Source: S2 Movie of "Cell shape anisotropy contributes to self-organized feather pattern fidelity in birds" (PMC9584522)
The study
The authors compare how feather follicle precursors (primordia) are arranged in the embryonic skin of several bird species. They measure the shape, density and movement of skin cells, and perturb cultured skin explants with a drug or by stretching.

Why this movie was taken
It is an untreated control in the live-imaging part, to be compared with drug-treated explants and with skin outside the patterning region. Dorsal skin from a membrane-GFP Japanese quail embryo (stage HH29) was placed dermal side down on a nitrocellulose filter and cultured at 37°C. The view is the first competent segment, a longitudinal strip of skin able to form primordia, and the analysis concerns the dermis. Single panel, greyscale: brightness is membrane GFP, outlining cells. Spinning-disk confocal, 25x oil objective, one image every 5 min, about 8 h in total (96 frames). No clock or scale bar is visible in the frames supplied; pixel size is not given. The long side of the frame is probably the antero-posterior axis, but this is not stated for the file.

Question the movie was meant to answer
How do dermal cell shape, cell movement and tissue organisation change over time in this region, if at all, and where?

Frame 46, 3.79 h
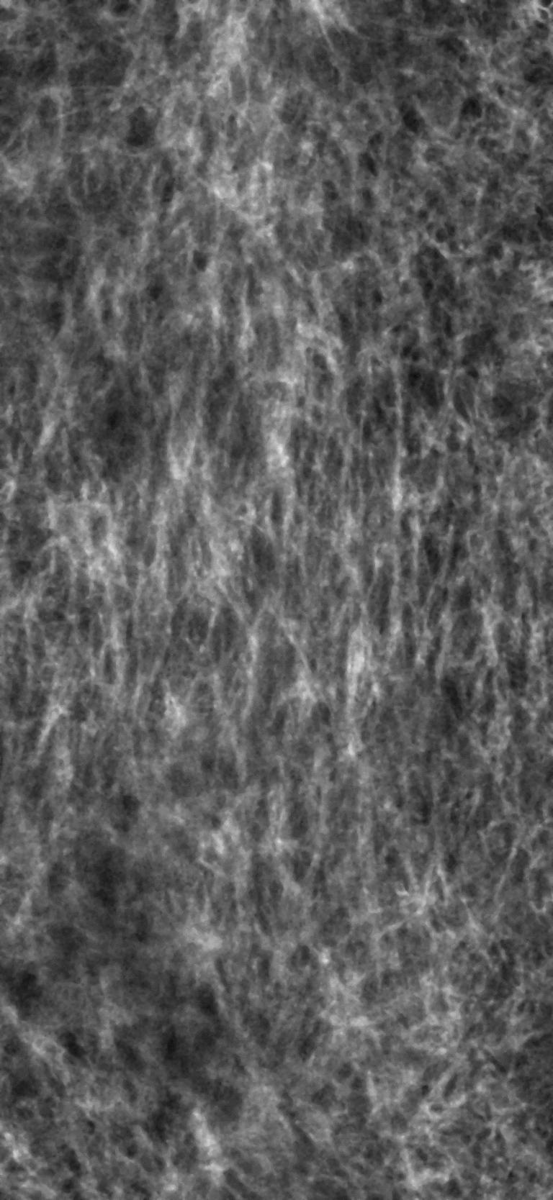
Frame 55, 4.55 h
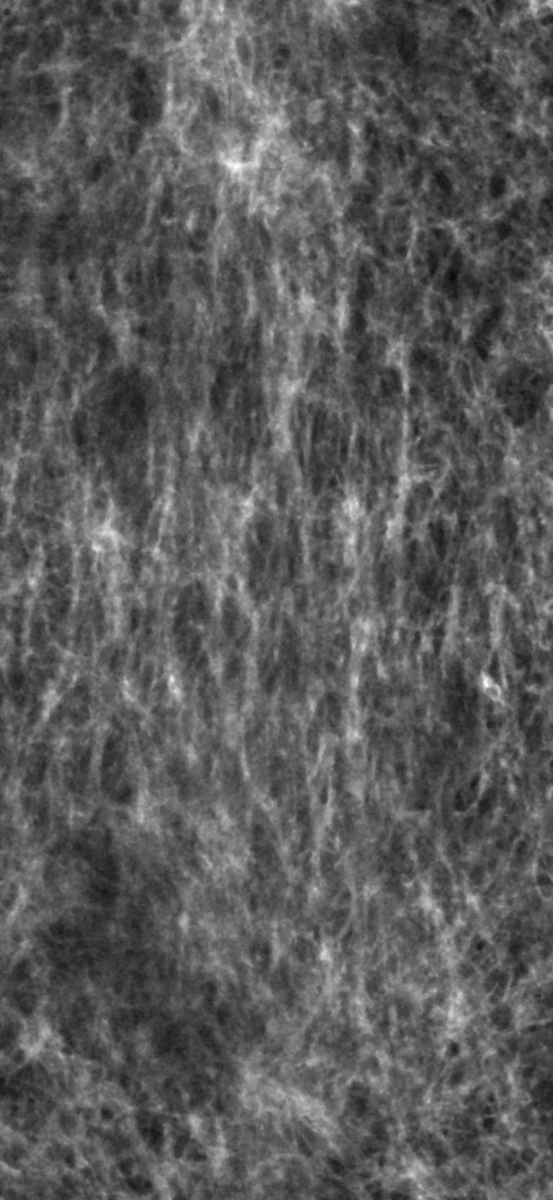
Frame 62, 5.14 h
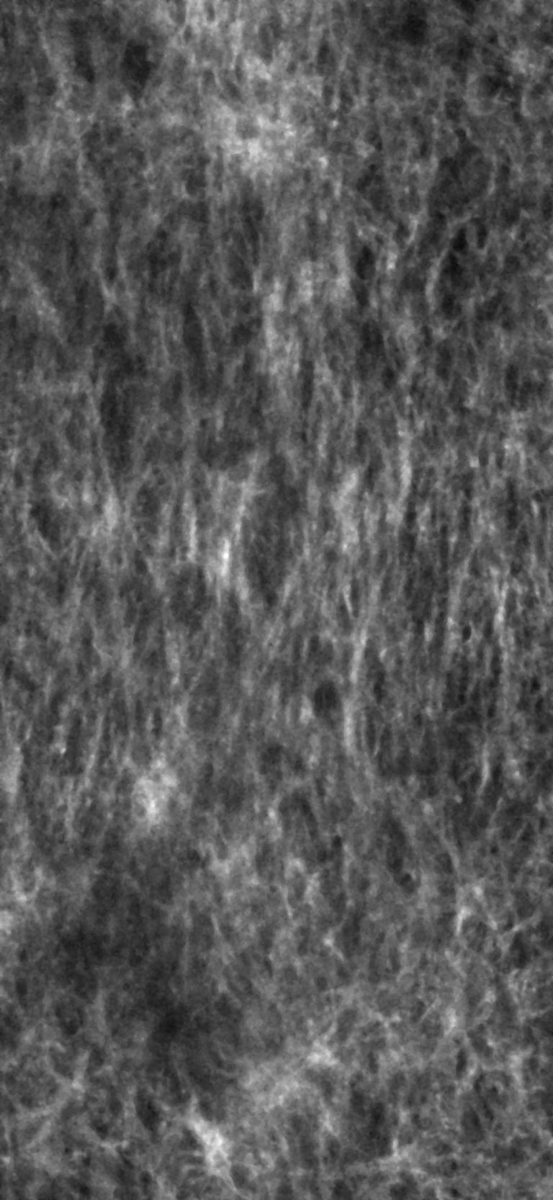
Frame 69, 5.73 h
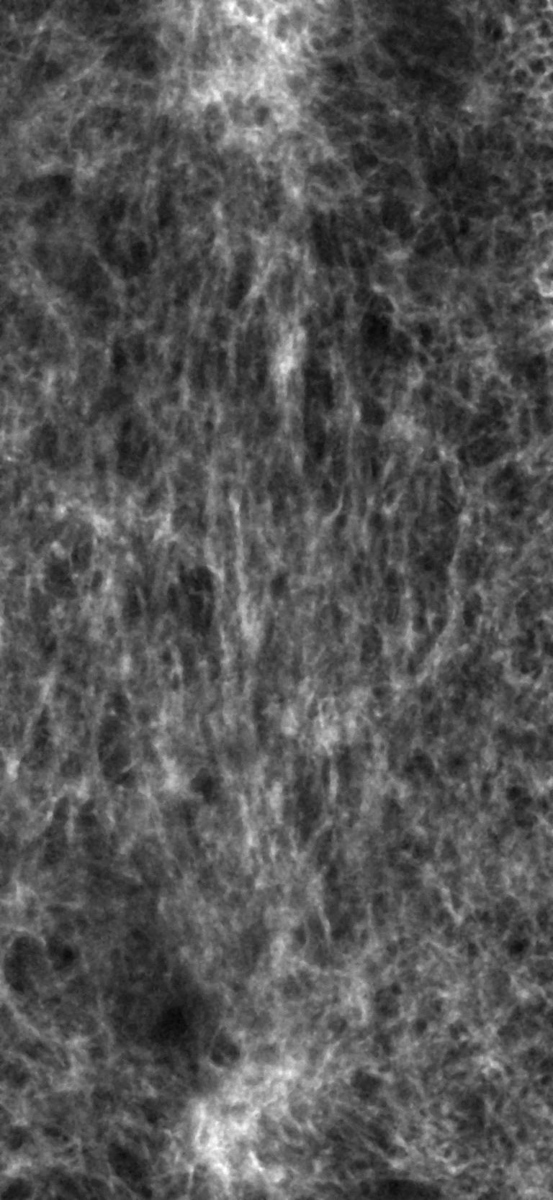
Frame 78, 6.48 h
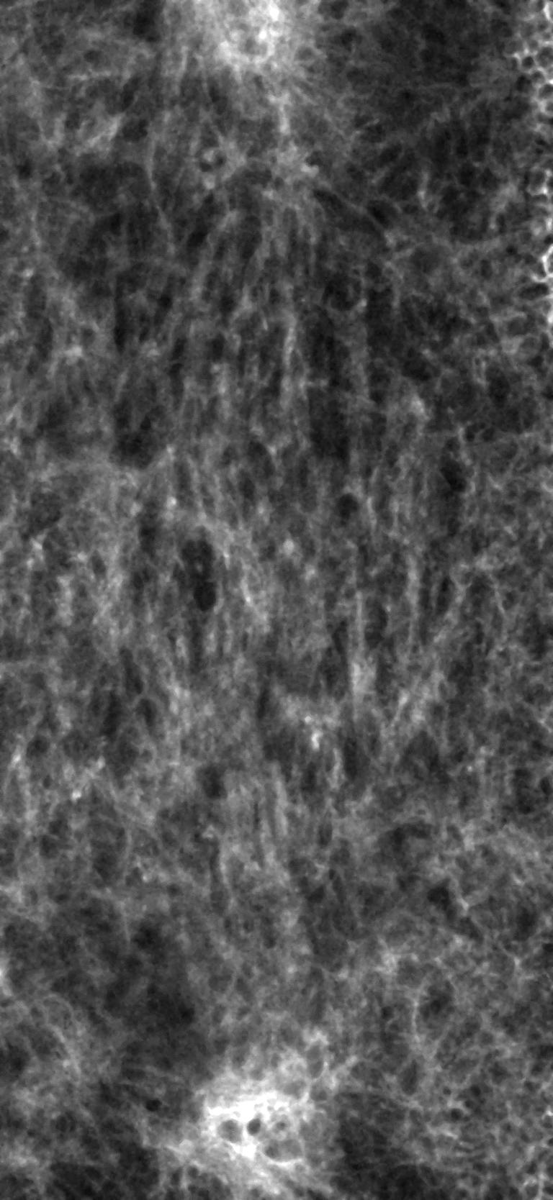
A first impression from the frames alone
Two nodes joined by an oblique bridge appear to draw together before the lasting aggregate forms. Frames: at about 5.0-5.2 h membrane-GFP processes form an oblique band with a bright node at each end. By 5.47-5.64 h the band is shorter and broader, and from 5.73 h one patch is seen that later becomes the compact aggregate. The field shows no net flow toward this site. Inference: the condensation may be seeded by coalescence of a few nodes along a shared cell or matrix bridge, rather than by uniform radial recruitment. Established: mesenchymal cells can contract shared matrix and align it between clusters. Caution: the final joining coincides with the whole-field depth change at 5.73 h.

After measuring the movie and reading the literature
Two bright skin-cell clusters do not draw together
At the one place where this was claimed, two bright spots joined by a slanting band stay about the same distance apart while the space between them brightens and one spot fades, so the movie does not show clusters merging to seed a feather precursor.

First, what cannot be tested: this is one site in one plane with every membrane labelled, without depth, single-cell tracks or matrix label. The claim needs the two nodes to approach before the abrupt field change at frame 69; that could be tested and came out against it.

A feather primordium begins when loose dermal cells form a compact cluster. The first reader proposed that two bright nodes were pulled together along an oblique bridge. The structures are real: node A, a band and weaker node B in frames 59-65, and one patch from frame 69 that becomes the aggregate. But bright nodes joined by a line are common here: one criterion finds them in 40 of 48 frames of this movie, 24 of 24 of the drug movie and 4 of 13 of un-patterned skin.

For 1 of 1 pair, separation did not fall: 145-146 px at frame 57, 144 at 62, 147-149 at 68, against +3.4 +/- 5.5 px in random pairs. Imposed contractions lowered the end distance as expected (22%, 122 px; 11%, 132; 5.5%, 139), and 2 of 2 chosen pairs in the drug movie, where the authors report fusion, approached. Contraction of a few percent could be missed.

The band looked shorter because B dimmed while A and the middle brightened; its width did not grow. The kymograph shows a fading B and a filling gap. Both A and the middle patch were present before the episode.

Three results go the other way. A and the middle patch came 2-9 px closer on weak tracks, and A-B dipped by up to 8 px after the step before widening to 154-164 px. The site also expanded less than 31 of 32 other windows in frames 57-68 (areal -0.007 against +0.048 +/- 0.028), though not specially along the bridge (+0.012). Mild compaction is therefore possible, and fits the contraction the authors plot in control primordia.

Best explanation, about 75%: brightening in place, with an outlying patch fading or leaving focus. The apparent joining falls on the 68->69 step (correlation 0.63 against 0.81-0.90), probably a plane change (inference). Whether brightening means recruitment, compaction or focus is untested.

The paper reports stable control positions and fusion under Latrunculin A; its 10,000-px threshold would miss these nodes. The nearest opened paper, PMC6383868, already reports unstable intermediates in chicken. Nothing new is established; a multi-focal start remains a weak possibility.

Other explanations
1) Contractile coalescence along a bridge. For: A-middle -2 to -9 px on weak tracks; brief post-step dip of up to 8 px. Against: A-B +2 to +3 px, along-bridge strain +0.012 ranked 11th of 33, B fades without travelling. About 7%.
2) Change of optical plane making the apparent joining. For: isolated correlation drop at 68->69, A's dip and recovery. Against: cannot alone make the lasting aggregate; high-frequency contrast unchanged; depth is not recorded. Likely contributor, about 60%, not exclusive.
3) Recruitment or compaction not along the bridge. For: areal strain low for the field in 57-68; the paper plots contraction in control primordia. Against: absolute areal strain is near zero, ring estimates +0.05, -0.01, +0.09, and rank is ordinary after the step (7th of 33 for 69-83, 24th for 83-96). About 40%, may coexist with the best explanation.
4) Unstable intermediate that resolves (reported in chicken, PMC6383868): fits B fading; about 35%, a special case of the best explanation.

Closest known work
PMC6383868 (opened at keyword passages), nearest: live chicken skin shows 'appearance and resolution of unstable intermediates' and relocation of aggregates. Same: transient bright intermediates before a stable bud. Different: chicken, tissue scale; no two-node bridge in passages read.
PMC9584522 (source; opened): fusion of nascent structures only after Latrunculin A; larger, along the antero-posterior axis.
PMC5507405 (opened at keyword passages): mouse hair condensates; very local movement in controls, wider recruitment in self-organised ones.
PMC10553821 (opened at keyword passages): newly divided cells migrate into condensates; single cells.
PMC13226717 (opened at keyword passages): quail and chicken explants, later bud stages.
PMC11244807 (abstract only): modelled matrix bands joining contractile clusters.
PMC6107334 (abstract only): hair condensates by directional migration.
Left as new: nothing established.

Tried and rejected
Template tracks, three windows; blob peaks; random-pair null and imposed contractions; band moments; tile flow; strain rings (single-site values scatter by about 0.05, e.g. -0.050 along the bridge direction at a non-site, so I rely on the 32-window null); kymograph; S3 fusion control; automatic bridge count. Drift rejected as cause: separation is drift-free. Saturation rejected: at most 0.008% of pixels (frames 66-71). High-frequency contrast was uninformative for the step. A check returned no output and was rerun in part; a random-pair null after the step was not obtained. Searches in checks found no report of a contracting two-node bridge in feather dermis.

